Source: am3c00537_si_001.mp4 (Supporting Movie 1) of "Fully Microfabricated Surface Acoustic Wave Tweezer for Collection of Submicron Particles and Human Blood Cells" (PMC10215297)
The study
The authors build microchannels from laminated dry film resist on a lithium niobate chip. Electrodes on both sides of the channel launch surface acoustic waves (SAW) into it. They test how particles of different sizes, and blood cells, behave in the channel.

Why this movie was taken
It tests human blood diluted in phosphate buffered saline, containing erythrocytes (7–8 µm), leukocytes (7–20 µm) and thrombocytes (1–4 µm). No fluorescent marker is described for the cells; the images are greyscale optical microscopy. Three panels side by side show three cell concentrations, labelled 0.52, 0.70 and 1.05 x 10^9 cells/µl (units as printed). The channel runs horizontally and is about 150 µm wide; brackets mark its walls, and arrows labelled SAW point at it from above and below. The paper's blood experiments used 12.8 MHz, 400 mW and 25 µL/min; that these apply to this movie is likely but not stated. A high-speed camera was used; the frame interval is not given and no clock is printed. Whether SAW is on throughout is not stated. Scale bar 50 µm.

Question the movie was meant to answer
How are blood cells distributed across the channel over time, and does this differ with cell concentration?

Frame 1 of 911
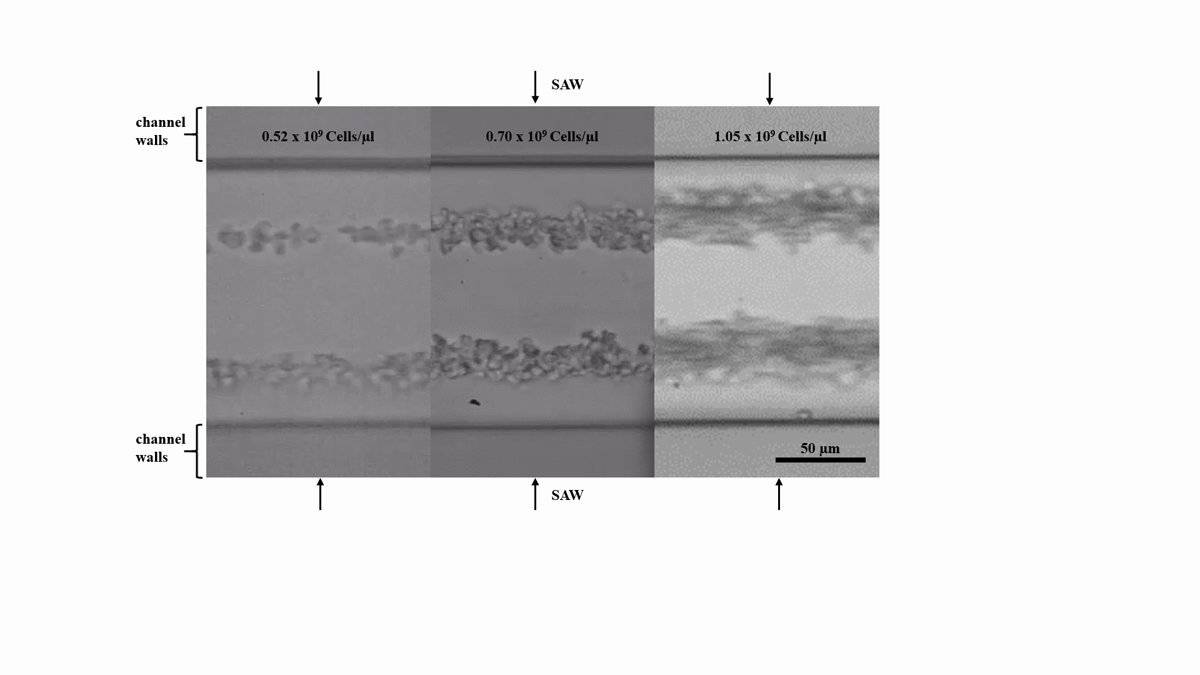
Human blood cells are being lined up by sound as they pass along a microchannel. Most are presumably erythrocytes, which far outnumber leukocytes and thrombocytes in blood. Cells denser and stiffer than saline are normally pushed by a standing acoustic wave to its pressure nodes, while flow carries them along the channel. That force scales with cell volume, so small thrombocytes are focused more weakly [PMC3153458]. The movie asks whether this order holds as crowding rises; the printed concentrations are probably per millilitre, since 10^9 erythrocytes could not fit in a microlitre.

The cells are already sorted into two lanes in every panel, about 70–75 µm apart near one quarter and three quarters of the channel width. This suggests that SAW is on and that force minima lie there, though the focusing itself is not seen. If 12.8 MHz applies, the surface wave is about 310 µm long (scaled from 600 µm at 6.65 MHz [PMC13028610]), so its simple nodes would be about 155 µm apart; two lanes at half that spacing hint at a more complex field, perhaps shaped by the walls or by streaming. At the lowest concentration, the lanes are one to a few cells wide, with a gap in the upper one. At the middle they are packed several cells across, and at the highest they are broadest, probably because cells exclude each other from filled sites; blur hides individual cells there. The centre and wall margins are nearly cell-free, and the few small specks there could be thrombocytes or debris.

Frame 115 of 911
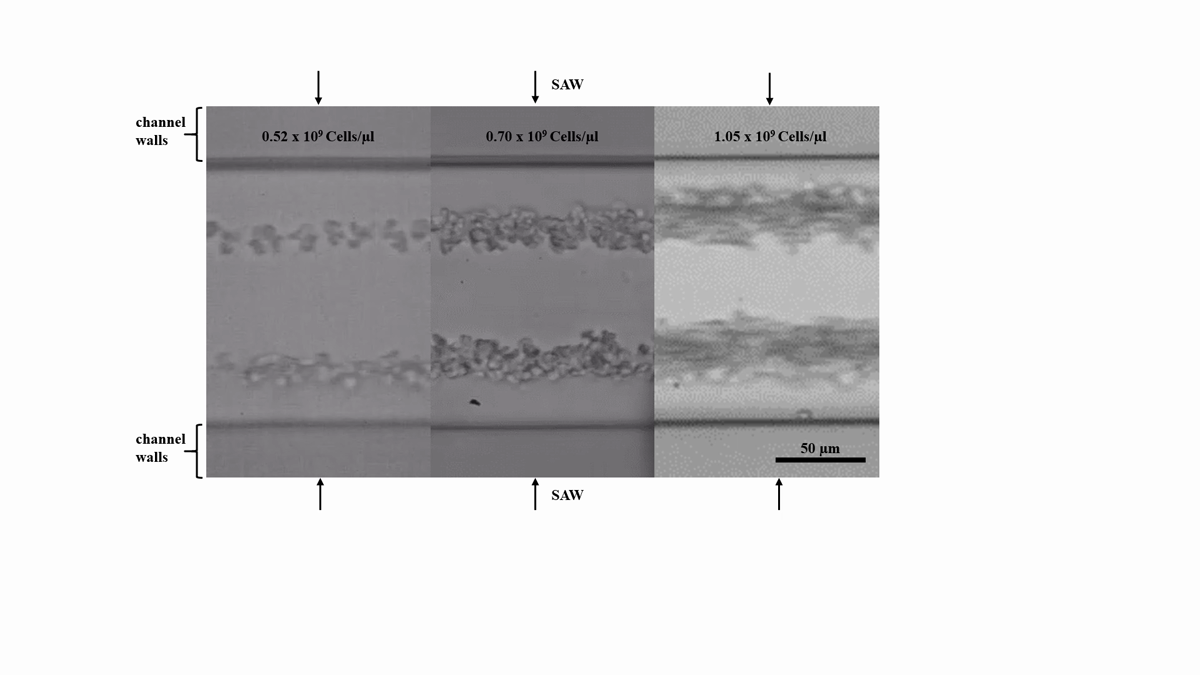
At the lowest concentration, the flow keeps supplying new cells while both lanes hold their position. From one new image to the next, the wall side of the upper lane advances about 90 µm and its central side about 70 µm, all in one direction along the channel. Gaps in the lane travel through with the cells, and no steady stream enters the centre or wall margins. This steady position despite turnover is what continuing acoustic trapping across the channel would produce, with drag free to carry cells along it. Without a SAW-off comparison, though, the cells could also have been focused upstream and simply stayed in their streamlines. The gaps probably reflect uneven cell supply rather than loss of focusing.

A few cells briefly lie on the central side of the lower lane, so confinement is not perfectly tight. One, about 7 by 10 µm, advances about 73 µm in one step without approaching the lane. Flow is normally faster toward mid-width, so the slower pace of the central-side cells suggests that they ride nearer the floor or roof. Lower-lane cells often look bright where upper-lane cells look dark, perhaps for the same reason.

At the two higher concentrations every cell stays in place, most likely because those panels are held stills; this is not evidence of jamming or arrested flow.

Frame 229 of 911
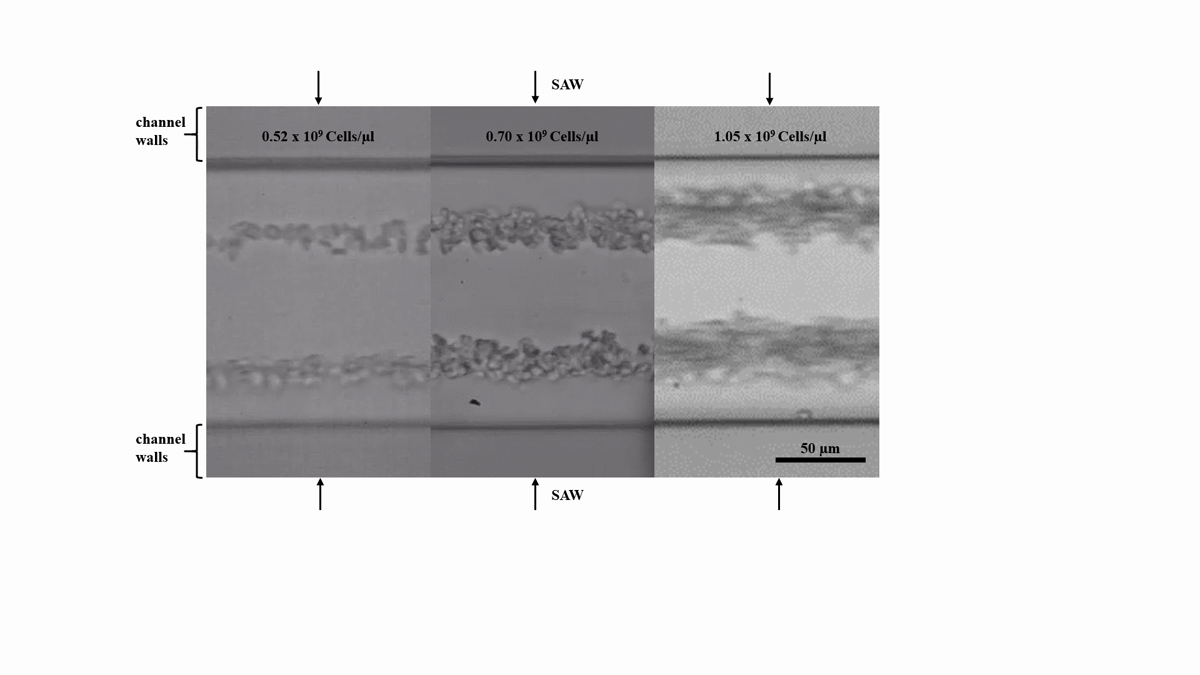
At the lowest concentration, nearly all the passing cells keep to the two lanes, but an occasional cell travels outside them. One lies on the central side of the lower lane, about 15 µm from its middle; a second, about 21 µm away, enters later. Flow carries a cell across the view in two or three images, so these are different cells and not one cell drifting out of its lane. The second advances about 68 µm in one step with no measurable sideways shift, so sound does not visibly draw it back over that short distance. It then leaves, and by the current frame that space is clear. At about 7 by 10 µm in a slightly blurred image, it fits an erythrocyte seen at an angle better than a single thrombocyte, and may ride at a height where the sound field is weaker.

The upper lane's cells come in short clumps with gaps, then as an almost unbroken file, while the lower lane stays more evenly filled. That fits uneven supply to the two lanes, with contact between neighbours rather than proven aggregation. The two denser samples show no cell movement.

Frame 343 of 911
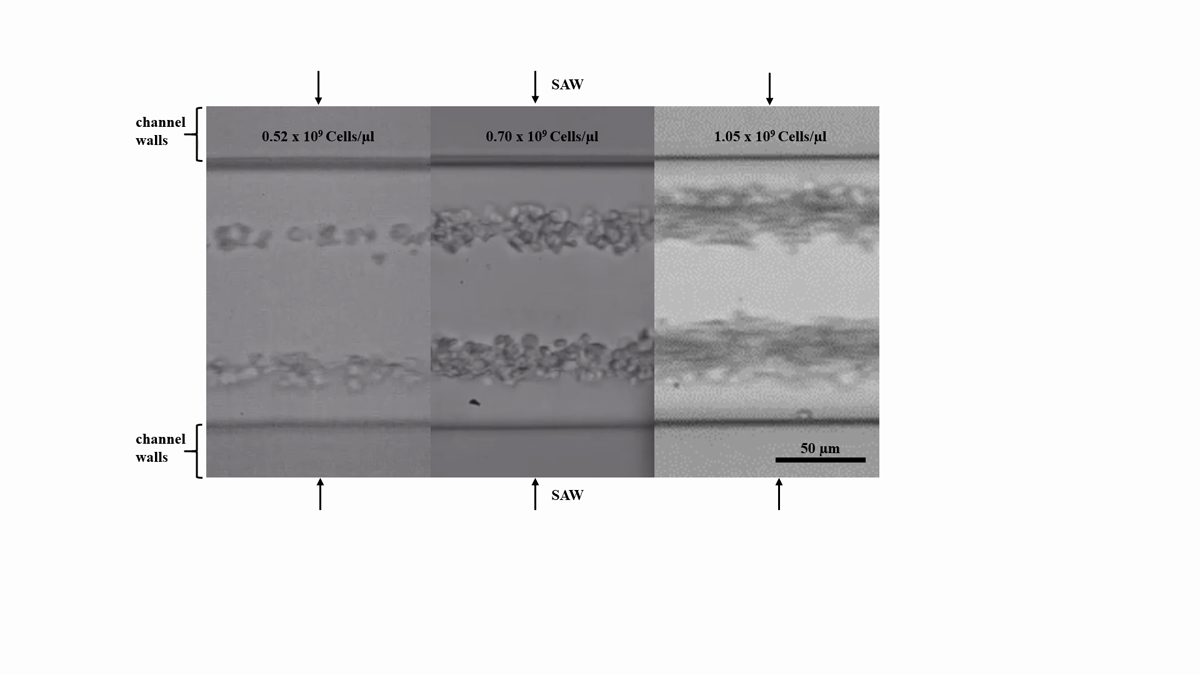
At the middle concentration, the packed lanes are now seen to be moving streams. Their wall-side cells advance about 43 µm from one new image to the next, yet both lanes keep their positions and their width of roughly 27 µm. The protruding cluster on the central side of the lower lane is gone, and other cells now form its uneven edge. This turnover supports the earlier reading that the panel was a held still, not a jam. Cells probably stack several abreast because the favoured sites fill and neighbours exclude each other, while sound still keeps the centre nearly clear.

Cells on the central edge of each lane advance only about 30–36 µm per image, although flow is normally faster toward mid-width, so they probably ride nearer the floor or roof. Specks about 2.5–3 µm across also pass through the centre. One advances only about 16 µm per image and holds its line for over 100 µm; its size fits a thrombocyte too small to be pushed strongly, though debris is possible. One dark particle beside the lower lane stays fixed as cells pass, so it is probably debris stuck to the channel.

At the lowest concentration, the upper lane thins to separate cells and short groups. One stray about 11 µm from its middle advances about 71 µm in the last step without moving sideways. The pattern then freezes because its clip has ended, so the stray is not shown to be trapped there. The densest sample remains still.

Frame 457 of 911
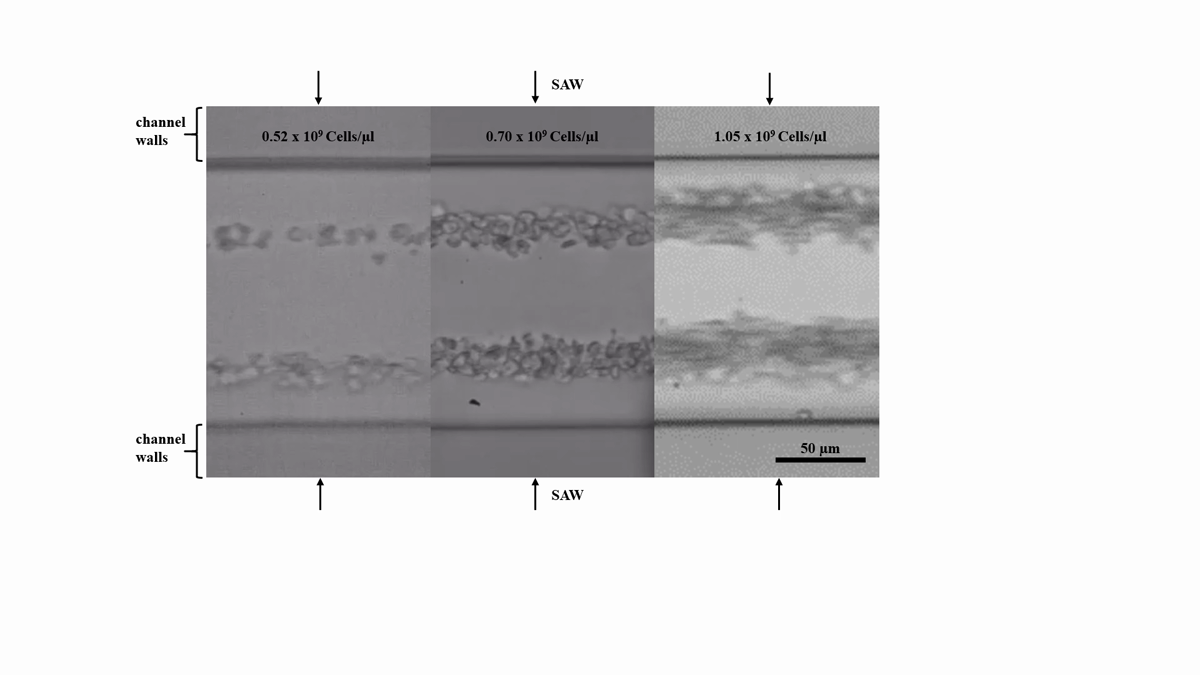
At the middle concentration, sound apparently keeps confining the cells while flow replaces them. Every sampled moment shows a new cell arrangement, yet both streams stay about 25 µm wide and no cell-sized object crosses the nearly clear centre. Clefts in the lanes, such as a notch in the lower one, appear and are gone by the next sample, so they are probably local gaps in supply carried past rather than breaks in focusing.

Most outlines are about 7–8 µm across, supporting erythrocytes as the main cells. Some look like pale discs with dark rims, while a few, including one on the central side of the upper lane, are thin and elongated, as erythrocytes seen edge-on would be. Mixed orientations suggest that the sound sets where cells travel more tightly than how they are turned.

One tiny speck in the centre never moves, so it is probably stuck debris; only the changing specks remain possible thrombocytes. The other two samples are still held, so they add nothing here.

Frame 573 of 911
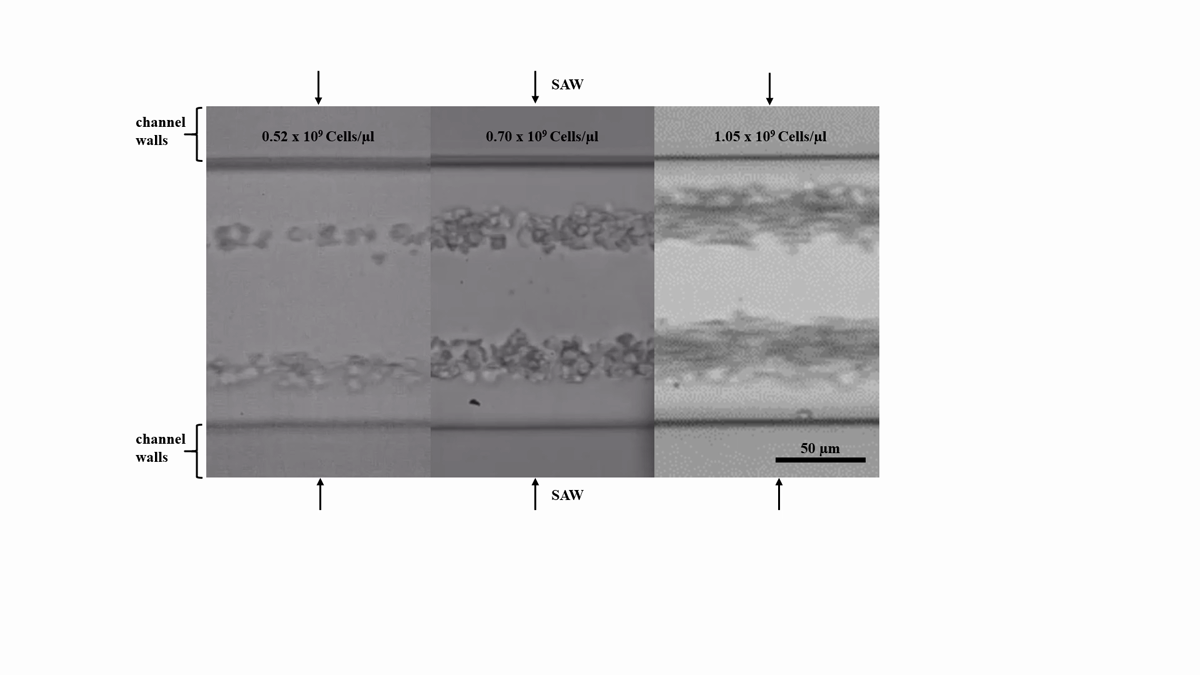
At the middle concentration, both streams become less evenly filled while the sound apparently still holds their positions. Their cells separate into groups, with a nearly clear gap in the upper stream and thinner stretches in the lower one. The groups still span about 25 µm, so crowding along the whole stream may not be all that sets its width. Attraction between cells, through scattered sound or erythrocyte adhesion, could keep groups together, but uneven supply explains the gaps equally well. One group bulges about a cell length toward the centre.

Several faint specks about 3 µm across now lie in the centre. Like the specks seen since this clip began, they move along it: the clearest advances about 20 µm per image without shifting sideways, about half the pace of the stream cells. Their size fits thrombocytes, too small to be pushed strongly to the streams, and their slow pace near mid-width suggests that they ride close to the floor or roof; debris is still possible.

In both streams, brighter cells tend toward the wall side and darker ones toward the centre. The wall-side cells keep advancing faster, about 43 µm against 30–36 µm per image. Wall drag across the width would give the opposite order, so cells most likely ride at different heights across each stream. The other samples remain held.

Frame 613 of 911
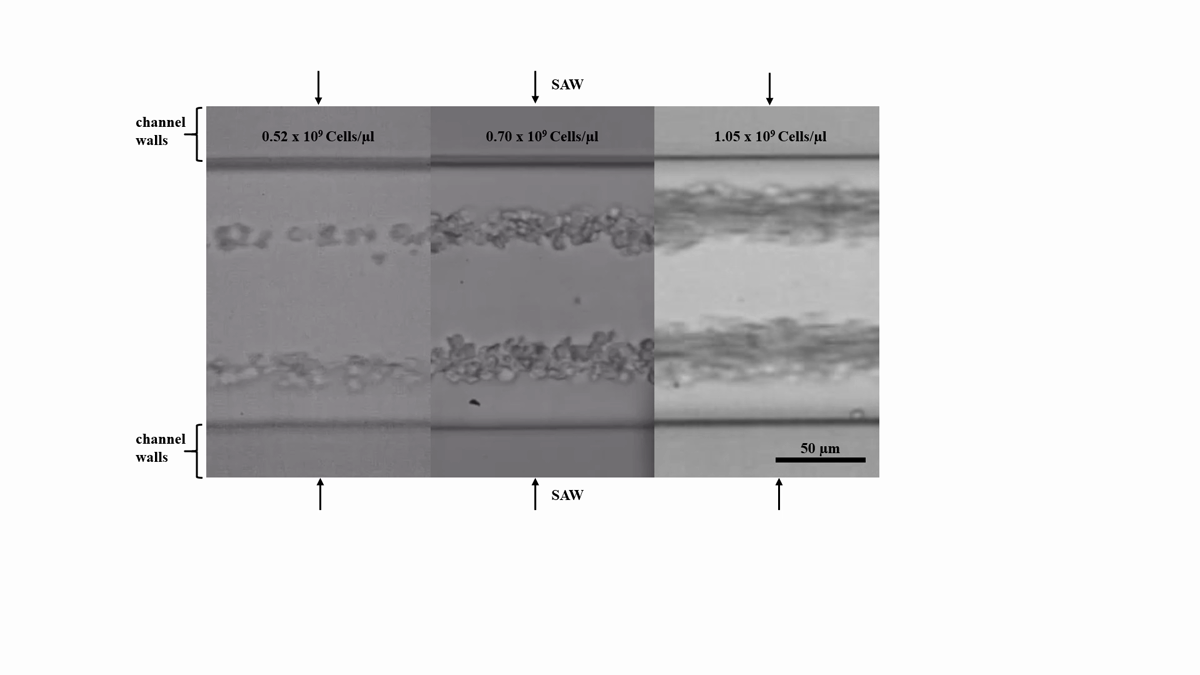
At the highest concentration, the cells now prove to be flowing too: after long stillness, both streams take on a new cell arrangement in the last sample, confirming that this panel was a held clip rather than a jam. Each stream keeps its position and spans roughly 30–40 µm, against about 27 µm at the middle concentration, while the centre stays almost empty. Acoustic confinement therefore probably still works when crowded, with filled sites forcing cells outward. Their streaky outlines fit motion blur and overlapping cells.

A ringed object beside the lower wall has moved about 30 µm along the channel in the single step since the still began to play. It is very probably one cell-sized object, such as an erythrocyte, carried in the slow near-wall flow. Specks inside the stream edges stay put, so they are probably stuck debris.

At the middle concentration, the gap in the upper stream is carried onward at the pace of the neighbouring cells and leaves the view, and full lengths of stream follow. The gap was therefore a break in supply and not a local failure of confinement. A speck about 3.5 µm across passes straight along the centre at about 20 µm per image, a possible thrombocyte, before that clip ends.

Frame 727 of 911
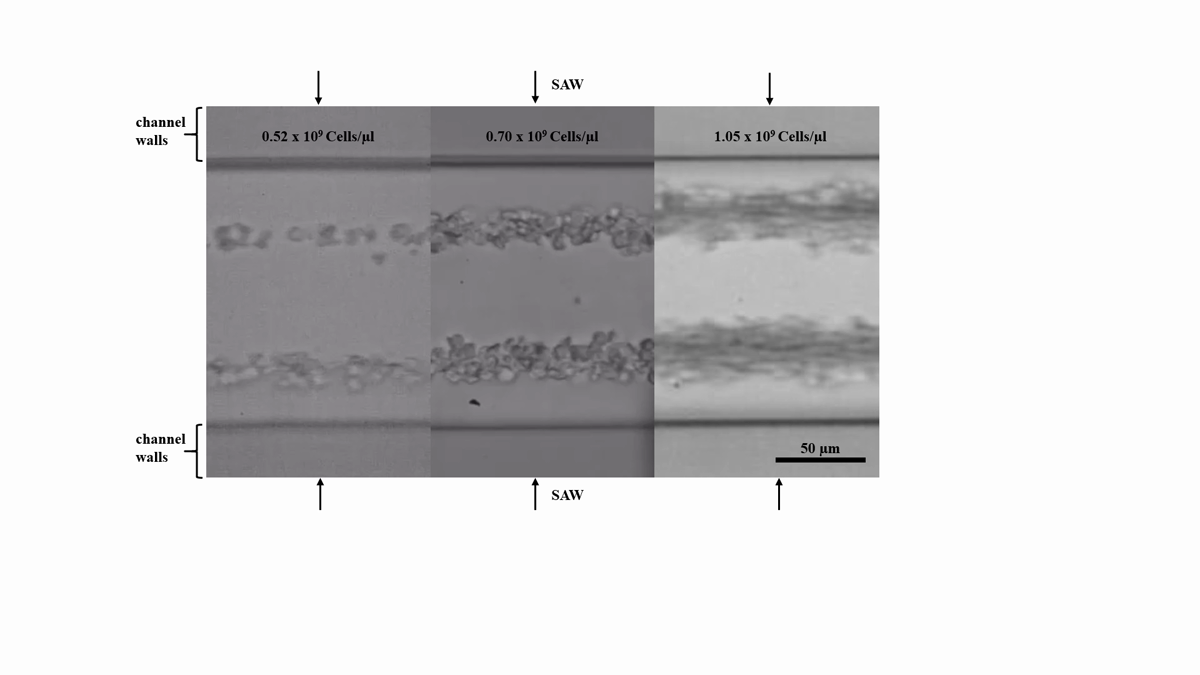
At the highest concentration, sound apparently still confines most cells to two streams, but a few travel outside them. New cells fill both streams at each sampled moment, yet their positions and 30–40 µm width hold, and no sustained spread closes the centre. Two cell-sized objects, about 8–10 µm across, pass one after the other almost on the channel midline. Each advances about 67–76 µm from one image to the next and shifts less than 1 µm sideways, so neither stream visibly captures it. Other blurred cells pass on the central side of the lower stream. Crowding could push such cells off filled sites, though weakly driven or never-captured cells are equally possible.

Beside the lower wall, ringed objects pass singly and in a group of three, then stop coming. Each can be followed for several images, advancing about 36 µm per image, roughly half the pace of the midline cells. At about 8 µm across, they fit erythrocytes better than bubbles. Their crisp outlines and slow pace place them in the slow near-wall flow, perhaps where the sideways acoustic force is weak, and they hug the wall without moving toward the stream.

The other samples remain held.

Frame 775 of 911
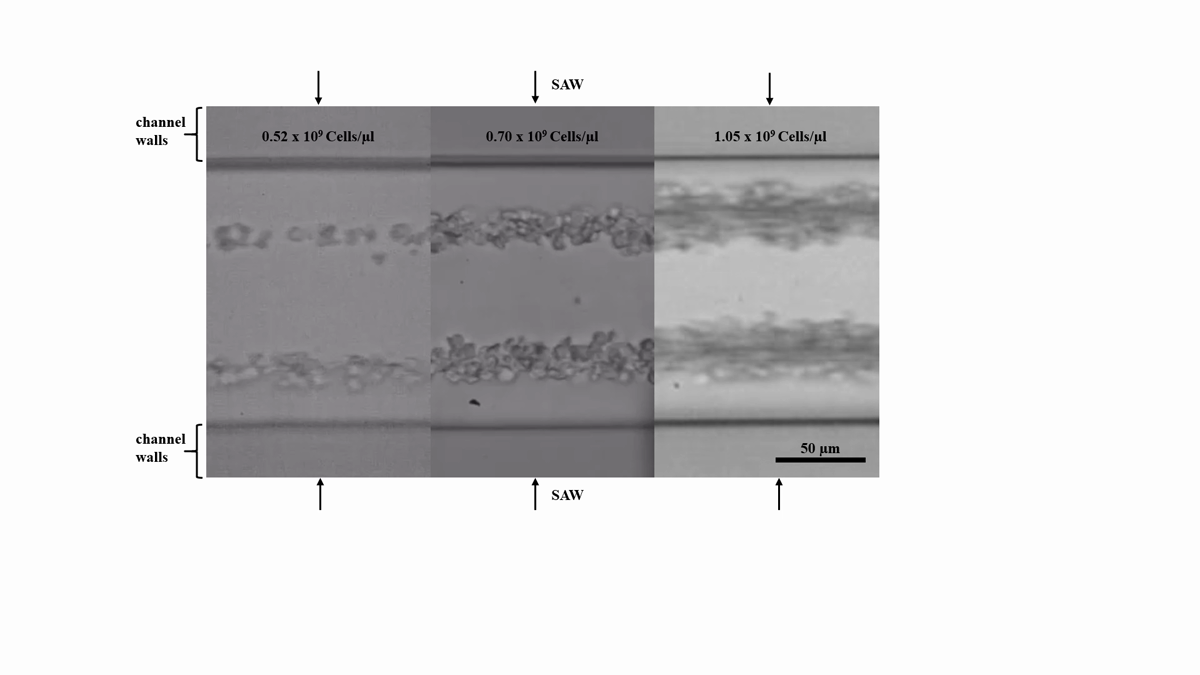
At the highest concentration, sound apparently keeps holding the crowded cells in two streams while flow replaces them. The cell texture changes at every sampled moment, yet stream width and the almost empty centre persist, so crowding shows no sign of gradually overcoming confinement.

Both streams now show a mirrored internal order: brighter, rounder cells line their wall-side edges, while darker, streaked cells fill the core and central side. This extends the pattern seen at the middle concentration. Simple one-sided lighting would not readily mirror it, so cells may ride at different heights, perhaps set by an uneven sound field or by acoustic streaming. The outermost cells advance only about 50–65 µm per image, less than the midline strays seen earlier. Slower flow near the wall therefore helps explain why they are less smeared, although at the middle concentration the wall-side cells were the faster ones.

Beside the lower wall, two ringed objects about 20 µm apart pass together at about 36 µm per image, nearly keeping their spacing, and are gone by the current frame. These recurring strays, probably erythrocytes, show that a few cells keep travelling outside the streams without accumulating there. The other samples remain held.

